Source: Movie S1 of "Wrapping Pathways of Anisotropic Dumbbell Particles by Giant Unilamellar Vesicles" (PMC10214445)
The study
The authors use a cell-free model of the first stage of passive endocytosis, with giant unilamellar vesicles (GUVs, mainly DOPC lipid) and micrometre-sized polystyrene dumbbells, each made of two equal spheres about 0.98 µm across (long axis about 1.96 µm). Biotin on mobile lipids in the membrane binds NeutrAvidin fixed on the particle. They ask how a non-spherical object interacts with a membrane, using experiments, simulations and theory.

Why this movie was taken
It is an example recording of one dumbbell and one GUV. Optical tweezers are used to bring particles into contact with the GUV. Green is BODIPY dye in the dumbbell; magenta is rhodamine-labelled lipid in the GUV membrane; overlap of the two can look white. It is a single-panel, two-channel confocal view of one focal plane; the focal height was adjusted by hand during recording, so the apparent vesicle size may change for that reason. Recorded at 59 frames per second and shown 3x accelerated ("3.0 x" label); no clock is printed. Scale bar 3 µm.

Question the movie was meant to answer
How do the position and orientation of the dumbbell relative to the membrane change over time after contact, if at all?

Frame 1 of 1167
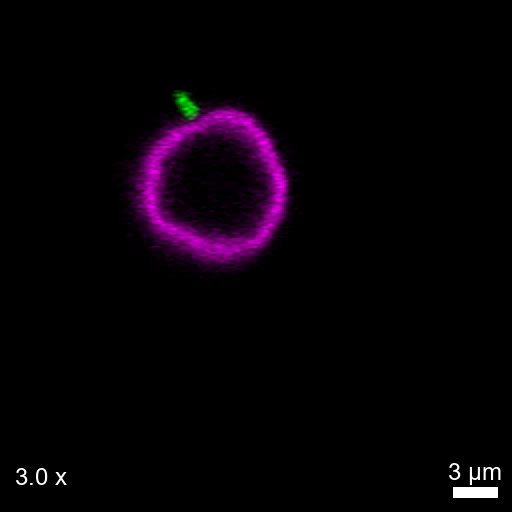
The system is a stripped-down version of the first step of passive uptake: a lipid bilayer meeting a sticky particle, with no cytoskeleton, coat proteins or ATP. Biotin-lipids diffuse in the fluid GUV membrane and can be captured by NeutrAvidin fixed on the dumbbell. Each bond pays adhesion energy, while wrapping costs bending energy and, if the membrane is taut, stretching work. On a dumbbell these costs vary with position: the lobes curve evenly, but the waist between them is saddle-shaped, so the path of wrapping may depend on whether the particle meets the membrane by its tip or its side. The experiment asks whether the dumbbell tilts and sinks in after contact.

At the start, the dumbbell points its long axis within about 20° of the membrane normal as seen in this plane, with one lobe close to the bilayer and the other in the medium. Rhodamine-lipid covers neither lobe, so the particle is unwrapped and may not yet be bound. The GUV section is roughly 9 µm across with a broad, blurred edge, so the plane probably cuts away from the equator, where the bilayer slopes through the section. The vesicle may therefore be larger, and the true tilt greater, than they look. Its uneven outline, slightly flattened beside the particle, suggests a floppy membrane with spare area for wrapping, though tweezer pushing could contribute to the dent.

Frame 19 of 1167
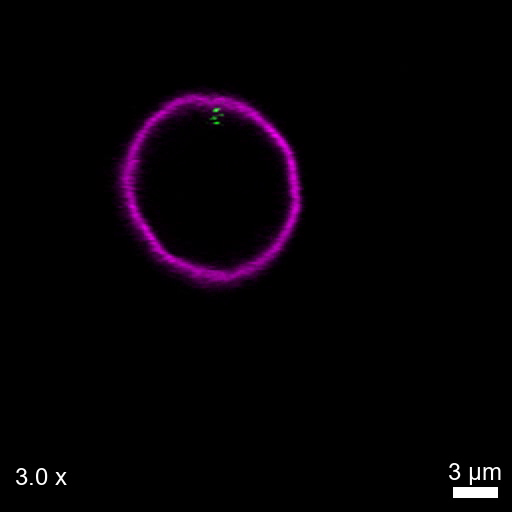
The dumbbell makes contact with the bilayer tip first, but wrapping is not shown. One lobe comes to overlap the rhodamine-lipid, then both straddle the contour, and finally the BODIPY signal is faint, patchy and just inside it. The long axis mostly stays within about 20–40° of the in-plane membrane normal.

Over the same frames the GUV section widens from about 8.5 to 11.5 µm and its edge sharpens, as focus moves toward the equator. That alone carries the contour outward by about 1.5 µm and so accounts for most of the apparent entry; a real approach, or a tweezer push, could supply the rest. The overlap on the leading lobe is no brighter than the membrane beside it, and no rhodamine pocket or shell forms around either lobe, so the particle probably lies against a sloping bilayer and is seen from a deeper plane. Biotin–NeutrAvidin bonds may be forming at the tip, but nothing here reports them. The uneven outline still fits a low-tension vesicle with area to spare.

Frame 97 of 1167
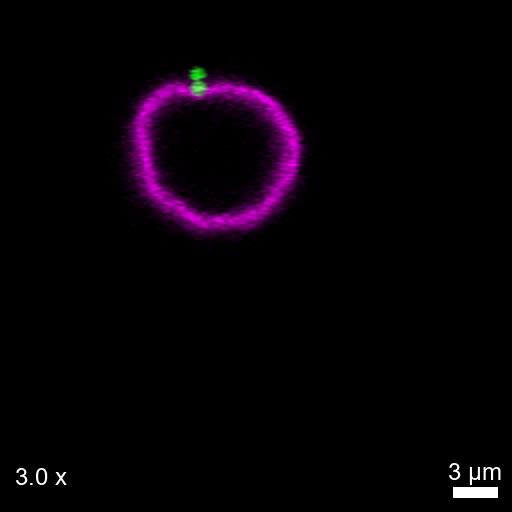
The dumbbell comes to rest end-on at the bilayer, one lobe touching it and the other in the medium, after an interval in which it shows no lasting entry. It appears across or just inside the contour, then wholly outside with both lobes free of rhodamine-lipid, then with its inner lobe on the membrane again. Focus changes, undulations of a floppy vesicle or a trap moving the particle explain such reversals better than repeated wrapping and unwrapping. Because both lobes were clear of the membrane midway, a firm attachment may only form in the later part.

By the end the lobe centres lie about 1 µm apart, so the long axis is nearly in the focal plane and mostly within about 20° of the in-plane normal. The inner lobe overlaps the rhodamine-lipid in a shallow dip, while the outer lobe carries no visible membrane. This arrangement lasts as the vesicle changes shape, which suggests biotin–NeutrAvidin bonds, although the tweezers could still be holding the particle. Wrapping is at most partial.

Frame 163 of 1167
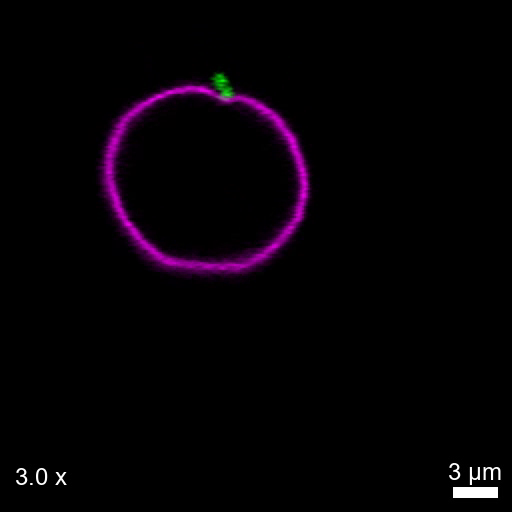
The dumbbell stays linked to the bilayer by one lobe but pivots about that contact, so it is attached without being held at a fixed angle. It leans from nearly end-on to roughly 45° from the membrane normal and keeps a median lean near 40°. Its BODIPY signal then fades, probably as it leaves the focal plane, and it returns still tilted, outer lobe bare. The particle and vesicle shift together with the inner lobe at the contour, which strengthens the case for biotin–NeutrAvidin bonds, although a trap could also be moving the particle.

The contact looks small. The section widens to about 12.5 µm and sharpens, as expected nearer the equator, and the rhodamine-lipid dips beneath the inner lobe's tip without visibly enclosing it; the fuller overlap noted earlier probably owed much to the blurred membrane edge. Mobile biotin-lipids probably let a shallowly bound lobe swivel under thermal motion, but flow or residual trapping could also turn it.

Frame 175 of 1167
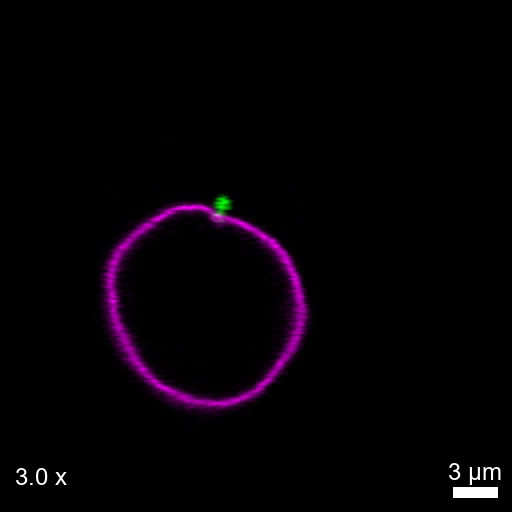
The dumbbell swings back upright on its seated lobe, reversing the earlier tilt. Its axis turns by roughly 40°, from a strong lean on one side to nearly along the local membrane normal. That suggests a lobe swivelling in a fluid bed of mobile biotin-lipids, though flow or trapping could also turn it.

Rhodamine-lipid dips inward beneath the inner lobe as a small, faint-edged pocket, while the outer lobe stays bare in the medium. The vesicle edge is sharp here, so the pocket is probably real, shallow wrapping and not blur. The inner lobe's BODIPY weakens as it tips partly out of focus, so the pocket's extent is uncertain, and the particle's centre does not move inward, so deeper entry is not shown.

GUV and particle travel about 8 µm together without separating, probably through stage motion or flow. That favours biotin–NeutrAvidin attachment over holding by a stationary trap, though a steered trap remains possible.

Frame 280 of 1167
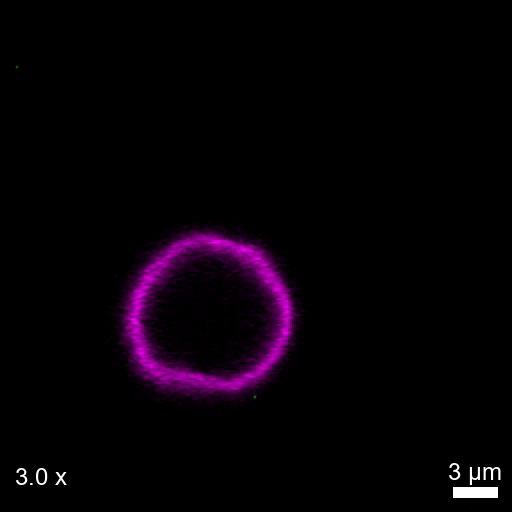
The dumbbell stays anchored by one partly wrapped lobe and keeps changing its angle, so its upright posture was only transient. It leans roughly 30–45° to one side of the local membrane normal, returns upright, then leans to the other side, and at times tips in depth so that only one membrane-overlapped lobe is seen. While both lobes are in focus, the membrane turns inward on either side of the inner lobe and rhodamine-lipid lines its underside, now about as bright as the contour itself. This strengthens the case for a real, slowly growing pocket, while the outer lobe stays bare. Because the wrapped lobe is spherical, turning it should cost little bending energy until the membrane edge reaches the saddle-shaped waist, so thermal motion could drive the swings, though flow remains possible.

The GUV's shifting flat stretches still suggest low tension. The BODIPY signal then fades patchily just outside the contour and disappears, as the vesicle section shrinks from about 13 to 9.6 µm and blurs. This fits focus moving away from the equator, and shows neither engulfment nor detachment.

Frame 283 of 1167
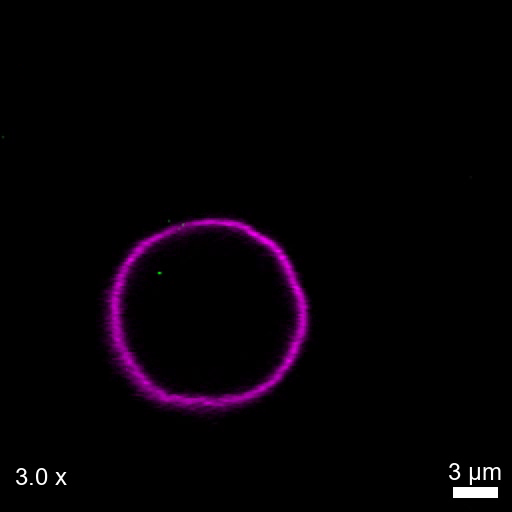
The GUV is probably the same size as before, with the focal plane now cutting it closer to its equator. The rhodamine-lipid contour sharpens and widens from about 10 to 12.4 µm within three frames, and a fluid bilayer normally tolerates only a few percent of area stretch before it ruptures. Gentle flat stretches and shallow bends persist around the outline, so the membrane still appears to have spare area that could feed wrapping.

The dumbbell remains essentially out of view, so its tilt and wrapping cannot be judged. A few faint BODIPY specks lie on and just outside a slightly flattened, dimmer stretch of membrane. They may be the first light from the attached particle as focus returns, but they are too sparse to resolve a lobe. The isolated speck inside the vesicle is more likely detector noise, since similar ones occur far from the membrane, and does not indicate engulfment.

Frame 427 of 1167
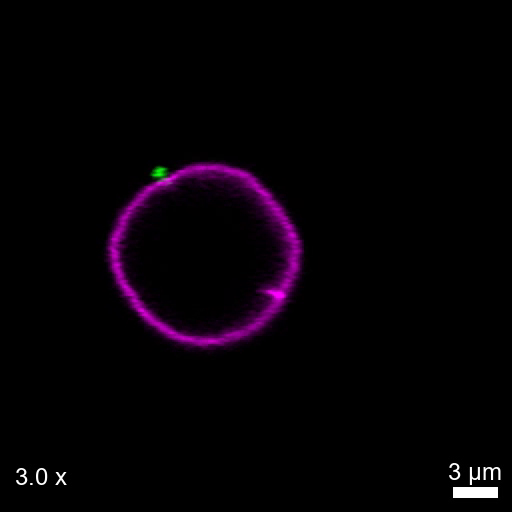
The dumbbell is still held by one lobe, and the pocket around that lobe has grown. When BODIPY returns, the section is sharp and near its widest, about 14 µm, so the bilayer stands almost perpendicular to the focal plane and tilt is read most reliably here. The long axis lies about 20° from the local normal, straighter than the earlier 40° lean. Rhodamine-lipid over the inner lobe is now about 1.3 times as bright as the contour, up from roughly equal, which fits two layers of curved membrane around a partly wrapped lobe. The outer lobe is bare. Biotin–NeutrAvidin bonds probably drive this slow spread.

The signal then becomes patchy across and inside the contour, reappears as a similar end-on column, vanishes and returns first as one faint, rhodamine-overlapped lobe about 1 µm inside, then as one clear bare lobe outside. Focus changes or out-of-plane tilting explain this better than entry and exit. Repeated return to the same notched stretch supports attachment.

The GUV also carries a rhodamine-rich inward structure, away from the dumbbell and lacking BODIPY, so it is not engulfed particle. It appears against the membrane, then separate in section, finally as a tapered projection nearly 2 µm long. It is probably a lipid tubule or small internal vesicle, which low-tension GUVs can use to store excess area.

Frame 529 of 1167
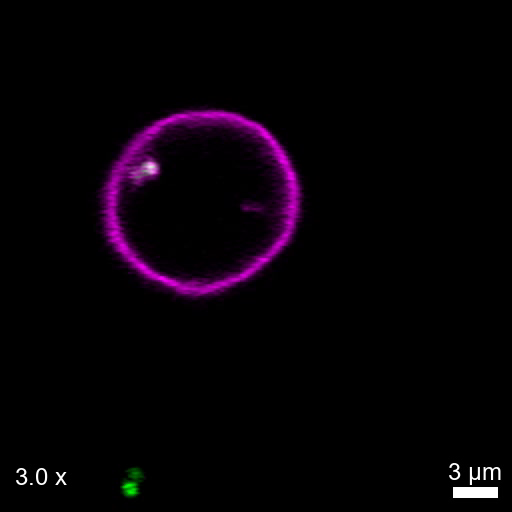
The dumbbell's inner lobe becomes much more completely wrapped, but engulfment of the whole particle is not established. At first it still rocks on its seated lobe, leaning about 30–45° one way and then the other, while the outer lobe stays bare. The notch deepens, and rhodamine-lipid surrounds most of the inner lobe at about 1.6 times the contour's brightness. The particle's centre shifts from the contour to a few tenths of a micrometre inside. Spreading biotin–NeutrAvidin bonds have probably carried the membrane edge close to the waist.

BODIPY then overlaps the contour, and one clear rhodamine-coated lobe appears inside, 1–2 µm from the edge, beside a fainter rhodamine-rich patch. A free dumbbell in the medium shows no rhodamine, so this coat is unlikely to be bleed-through. Only one lobe is resolved and the nearby contour is blurred, so the plane may be cutting obliquely through the bottom of the pocket, below a bare outer lobe. Covering both lobes would need only about 6 µm², roughly 1% of the GUV's area, which a floppy vesicle can supply.

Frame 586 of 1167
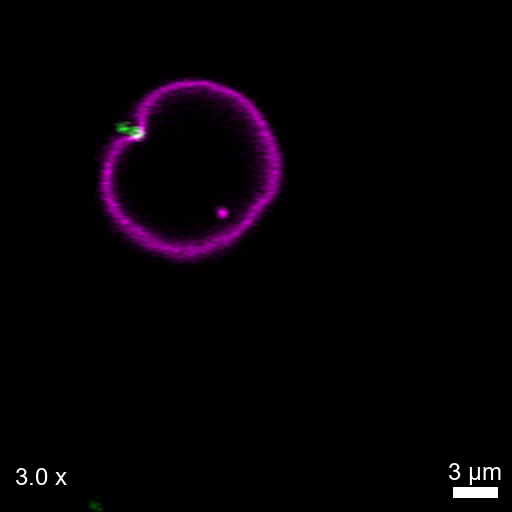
The dumbbell is wrapped to about its waist. As the section changes, both lobes first appear just inside the contour, the outer one only faintly overlapped, and then the outer lobe stands bare in a notch. The coated shape seen inside is therefore best read as one view of the same pocket, cut obliquely. BODIPY fades for a moment as focus is lost and returns at the same notch.

The inner lobe looks well wrapped. When focus sharpens, rhodamine-lipid surrounds nearly all of it and the outer lobe sits in the mouth of the pocket. In the last view the contour folds about 2 µm inward to a cusp at the inner lobe, deeper than the earlier shallow dip, though part of this may be the section plane. The wrapping edge has probably reached the waist, where sharper, saddle-like bending costs could stall it, while the floppy membrane dents around the wrapped lobe. A residual tweezer push could also deepen the notch.

The long axis still rocks, roughly 5–40° from the local in-plane normal. The BODIPY-free inclusion alternates between dot and short rod, as a flexible, tumbling lipid tubule would.

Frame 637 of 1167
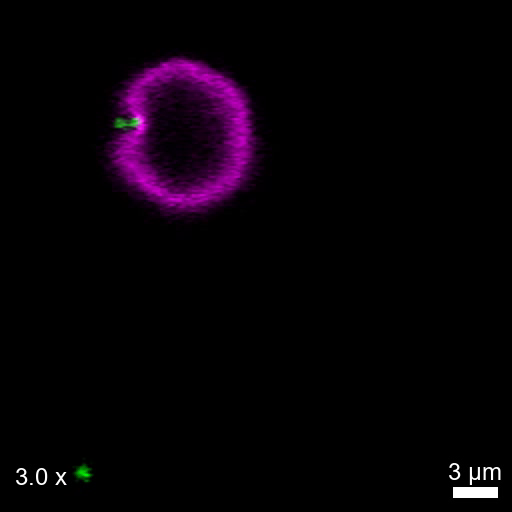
The dumbbell remains wrapped to about its waist and swivels more widely than before. At first, rhodamine-lipid nearly encloses the inner lobe while the outer one sits bare in the mouth of the fold. Both lobes then briefly lie 1–2 µm inside the contour with rhodamine-lipid over each, almost equally bright, before the outer lobe is bare again. This may be a deeper section through the pocket's walls, or a short-lived advance past the waist that slipped back; the movie cannot separate them. The long axis next leans to roughly 50–70° from the in-plane normal, stays strongly tilted for a while, and returns to within about 20° of it. The biotin-lipids flow with the bilayer and the open neck can deform, so a wrapped lobe can turn this far.

The GUV section shrinks from about 11 to 8 µm and blurs while the particle stays in focus. The dumbbell has therefore moved along the sloping bilayer toward the cap, by sliding in the fluid membrane or by vesicle rotation. There an axis lying in the plane is at least about 50° from the true membrane normal, so 'upright' is only its projection.

The stalled edge fits a bending barrier at the waist, but limited bonding or tension could also stop it. The BODIPY-free inclusion fades from a dot, then shows as a short rod touching the bilayer, probably a tubule still tethered.

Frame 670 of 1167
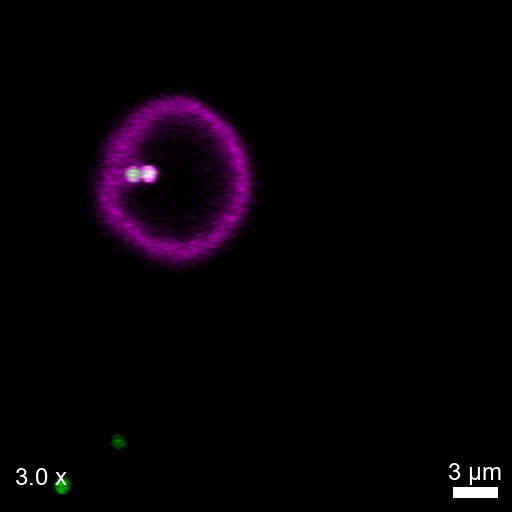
The dumbbell probably passes its waist: the membrane that held one lobe now extends along both. At first only the inner lobe carries a rhodamine-lipid rim, and the particle rocks by roughly 20°, its outer lobe bare in an open notch. Within about six frames both lobes lie inside the contour, and rhodamine-lipid lines the flanks of both for the rest of the interval. In several views this coat is open at the outer end, facing the GUV membrane, so the particle is in a deep pocket and its final closure is not shown. Free dumbbells in the medium still show no rhodamine, which argues against bleed-through.

The section widens from about 8 to 9 µm over the same frames, so a slightly deeper plane makes the entry look faster and more complete than it may be. The two-lobe coat lasts longer than in the earlier brief view, which favours real advance. If so, the long stall and quick change suggest the waist was a barrier: once the membrane edge crosses it, new biotin–NeutrAvidin bonds on the outer lobe can drive wrapping. A tweezer push remains possible.

The particle still pivots, leaning up to about 50° in the plane before returning near the in-plane normal. Because the bilayer slopes strongly here, it remains well tilted from the true normal.

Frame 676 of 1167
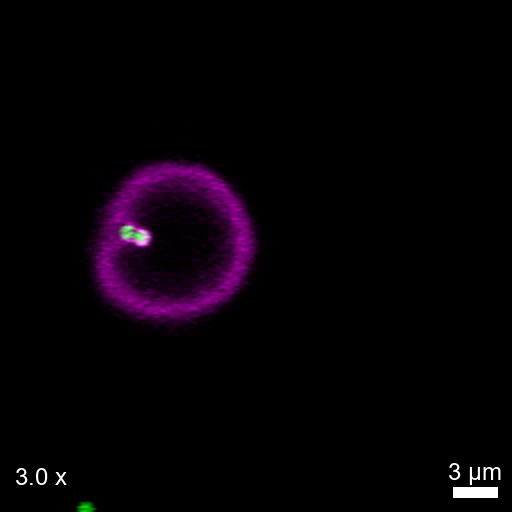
The dumbbell sits in a long, open membrane sheath, so wrapping has passed the waist but is not finished. Rhodamine-lipid forms a U: it caps the inner lobe brightly, runs along both flanks of the waist and outer lobe, and is missing at the outer end, which faces the blurred GUV contour. That opening explains why the outer lobe shows mostly BODIPY, and it probably marks a wide neck still joining the pocket to the GUV. A tilt in depth could hide part of the coat, but it would not readily leave both flanks lined and the end clear.

The long axis rocks by only about 10–20° around the in-plane membrane normal, with no lasting turn. GUV and particle travel about 3 µm together while keeping their spacing, and free dumbbells drift broadly the same way, so stage motion or flow probably carries them rather than a trap.

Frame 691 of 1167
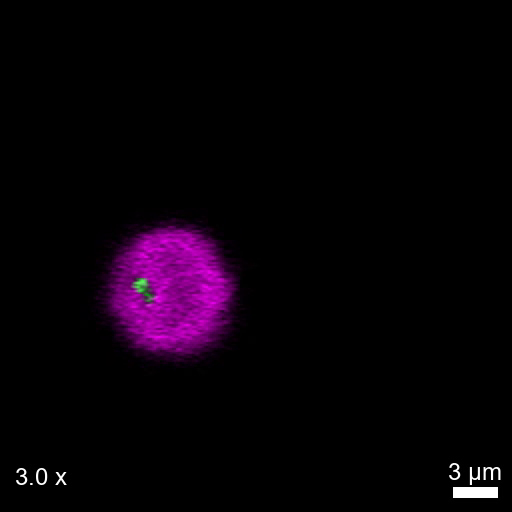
The open sheath around the dumbbell appears to close over its outer lobe, and the particle swings away from the in-plane normal. Rhodamine-lipid first forms a U open at the outer end, then rims both lobes with nearly equal strength. The long axis turns by roughly 40°, mostly early, then wavers by about 10–15°. The outer lobe also leaves the nearby contour, opening a gap of 1–2 µm, so any remaining opening must lie out of this plane. Biotin–NeutrAvidin bonds spreading over the second lobe would explain the fuller coat.

At the end, the focal plane jumps toward the GUV's cap, so rhodamine-lipid fills the disc. The dumbbell remains visible there, with BODIPY in a gap in the lipid where no rim shows. It must lie close under the cap. The gap may be the mouth of its pocket, opening toward the cap above the earlier section, although a shadow cast by the particle could also darken the membrane. Neither an open neck nor complete closure is established.

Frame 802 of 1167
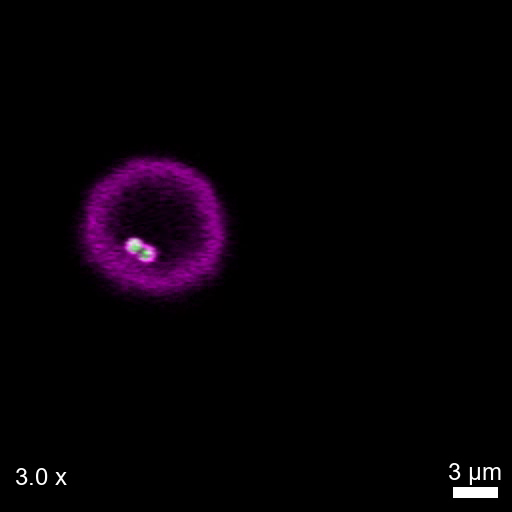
The dumbbell travels over the GUV's cap in a membrane sheath that covers both lobes but probably still has an opening. While it stays in focus the section is only about 4–8 µm wide, which places it near the pole, and it moves partway around the vesicle, roughly 5 µm along the surface. A pocket whose neck diffuses in the fluid bilayer would do this, but GUV rotation or flow could contribute.

In the shallowest sections the particle is a dark gap in the rhodamine-lipid disc, with BODIPY inside. Slightly deeper, rhodamine-lipid outlines it, sometimes as a complete ring around both lobes, sometimes as a U that leaves one lobe bare and darker than the blurred membrane around it. That depth dependence fits a sheath closed on its inner side and open toward the cap; shadowing by the particle, or tilt in depth, could also weaken one lobe. At the end bright rims surround both lobes against a dark lumen, so the wrapping edge is well past the waist.

The long axis swings through almost every in-plane angle. Near the cap an axis in this plane is nearly parallel to the membrane whatever its projection, so these swings are mostly turning along the surface. Complete scission is not established.

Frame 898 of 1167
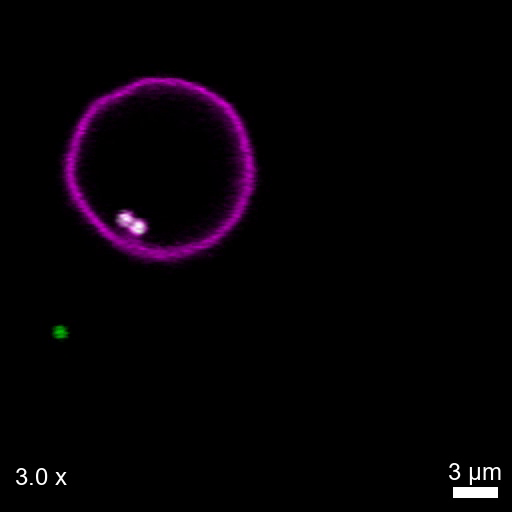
The dumbbell's coat goes from an open sheath to covering both lobes equally, the best evidence yet that wrapping is nearly complete. Early on, one lobe is repeatedly dark and only dimly labelled where it meets the GUV membrane, while the other is rimmed; slightly deeper sections between these views show an outline around both. Later, rhodamine-lipid forms a narrow hairpin around the particle, and its two legs run into the GUV contour. This is an open neck joining the pocket to the vesicle. The hairpin then gives way to two bright lobes of equal strength, with no dark gap left, and they stay so. The neck has probably narrowed or closed over the second lobe, although a change of section plane could exaggerate the step. A free particle shows BODIPY without rhodamine, which argues against bleed-through.

The long axis swings widely and ends nearly parallel with the membrane. The section widens from about 8 to 11.5 µm while the particle stays in focus, so it also moves away from the cap, by sliding along the fluid bilayer or by vesicle rotation.

The coated dumbbell stays within 1–2 µm of the contour. A thin neck is likely, but none is resolved at the end, so scission remains undecided.

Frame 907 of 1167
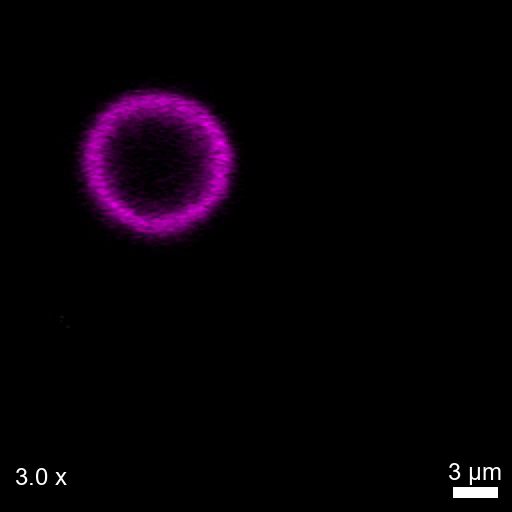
The dumbbell most likely remains wrapped over both lobes and close to the bilayer; the imaging plane leaves it before any new step of uptake can be seen. Just before it fades, both lobes still carry rhodamine-lipid and the long axis is still nearly parallel to the nearby membrane, with no clear turn. The gap to the contour closes mainly because the section narrows and its blurred edge slides inward over the particle, so this is not evidence of a neck or of outward movement, and scission stays undecided.

BODIPY then shrinks to a faint patch on the contour and disappears as the GUV section narrows from about 11.5 to 8 µm and its edge broadens. The free particle dims over the same frames, so a focus shift toward the cap explains the loss better than unwrapping or release.

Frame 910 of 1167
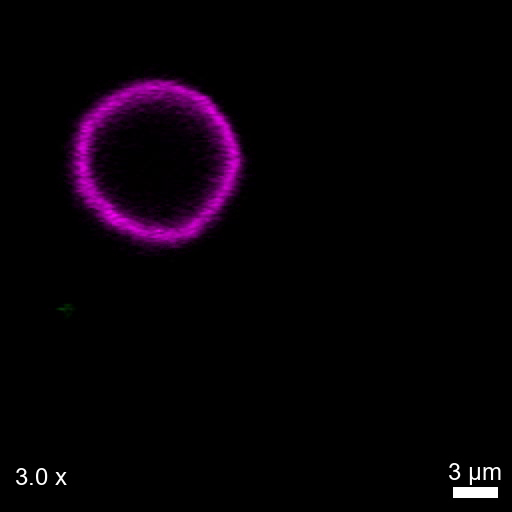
The uptake state did not visibly change: the wrapped dumbbell is still out of view, so its coat, angle and any neck cannot be judged. The GUV section widens from about 8 to 10 µm within three frames and its rhodamine-lipid contour narrows, while faint BODIPY returns from the free particle in the medium. Focus moving back toward the equator explains both changes, which supports the earlier reading that the attached dumbbell was lost to focus rather than released or unwrapped. It probably lies slightly deeper than the free particle, closer to the roughly 11.5 µm section where it was last clear.

The bilayer has straighter stretches meeting at a blunt corner on the side away from the free particle. This suggests the vesicle still has low tension and spare area after covering both lobes, so a shortage of membrane is unlikely to be pulling the particle back out.

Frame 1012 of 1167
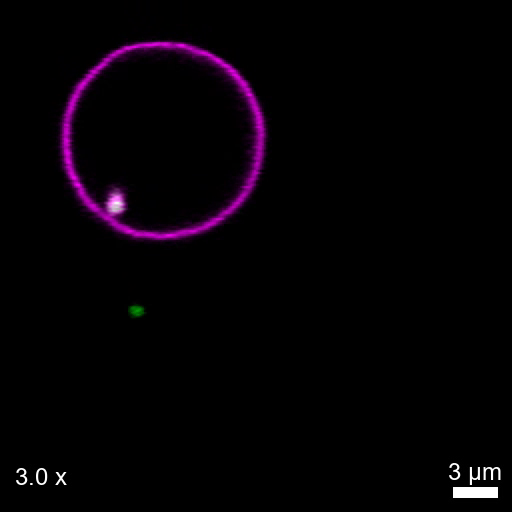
The dumbbell stays wrapped and close to the bilayer, and it keeps turning. It returns with rhodamine-lipid over both lobes, equally bright, while a free particle nearby shows only BODIPY, so the earlier loss was a change of focus or depth, not release.

The long axis starts nearly parallel to the membrane. One lobe then tips out of view, and for several frames a rhodamine-rich link with little BODIPY joins the remaining lobe to the contour. It may be a short neck, or the second coated lobe out of focus. The particle next stands closer to the membrane normal with one lobe touching the contour, swings back to nearly parallel, and tips in depth, leaving one dim coated lobe about 1 µm inside. It ends with one bright lobe near the contour and a fainter coated end deeper in.

Throughout, its centre keeps about 1 µm inside the contour, varying by only a few tenths of a micrometre. Thermal rotation on a short, flexible neck explains this steady spacing well; a detached coated particle would be free to wander into the lumen, though it could linger nearby by chance. The section widens from about 10.5 to 13 µm as the particle stays mostly visible, so it continues away from the cap toward the equator.

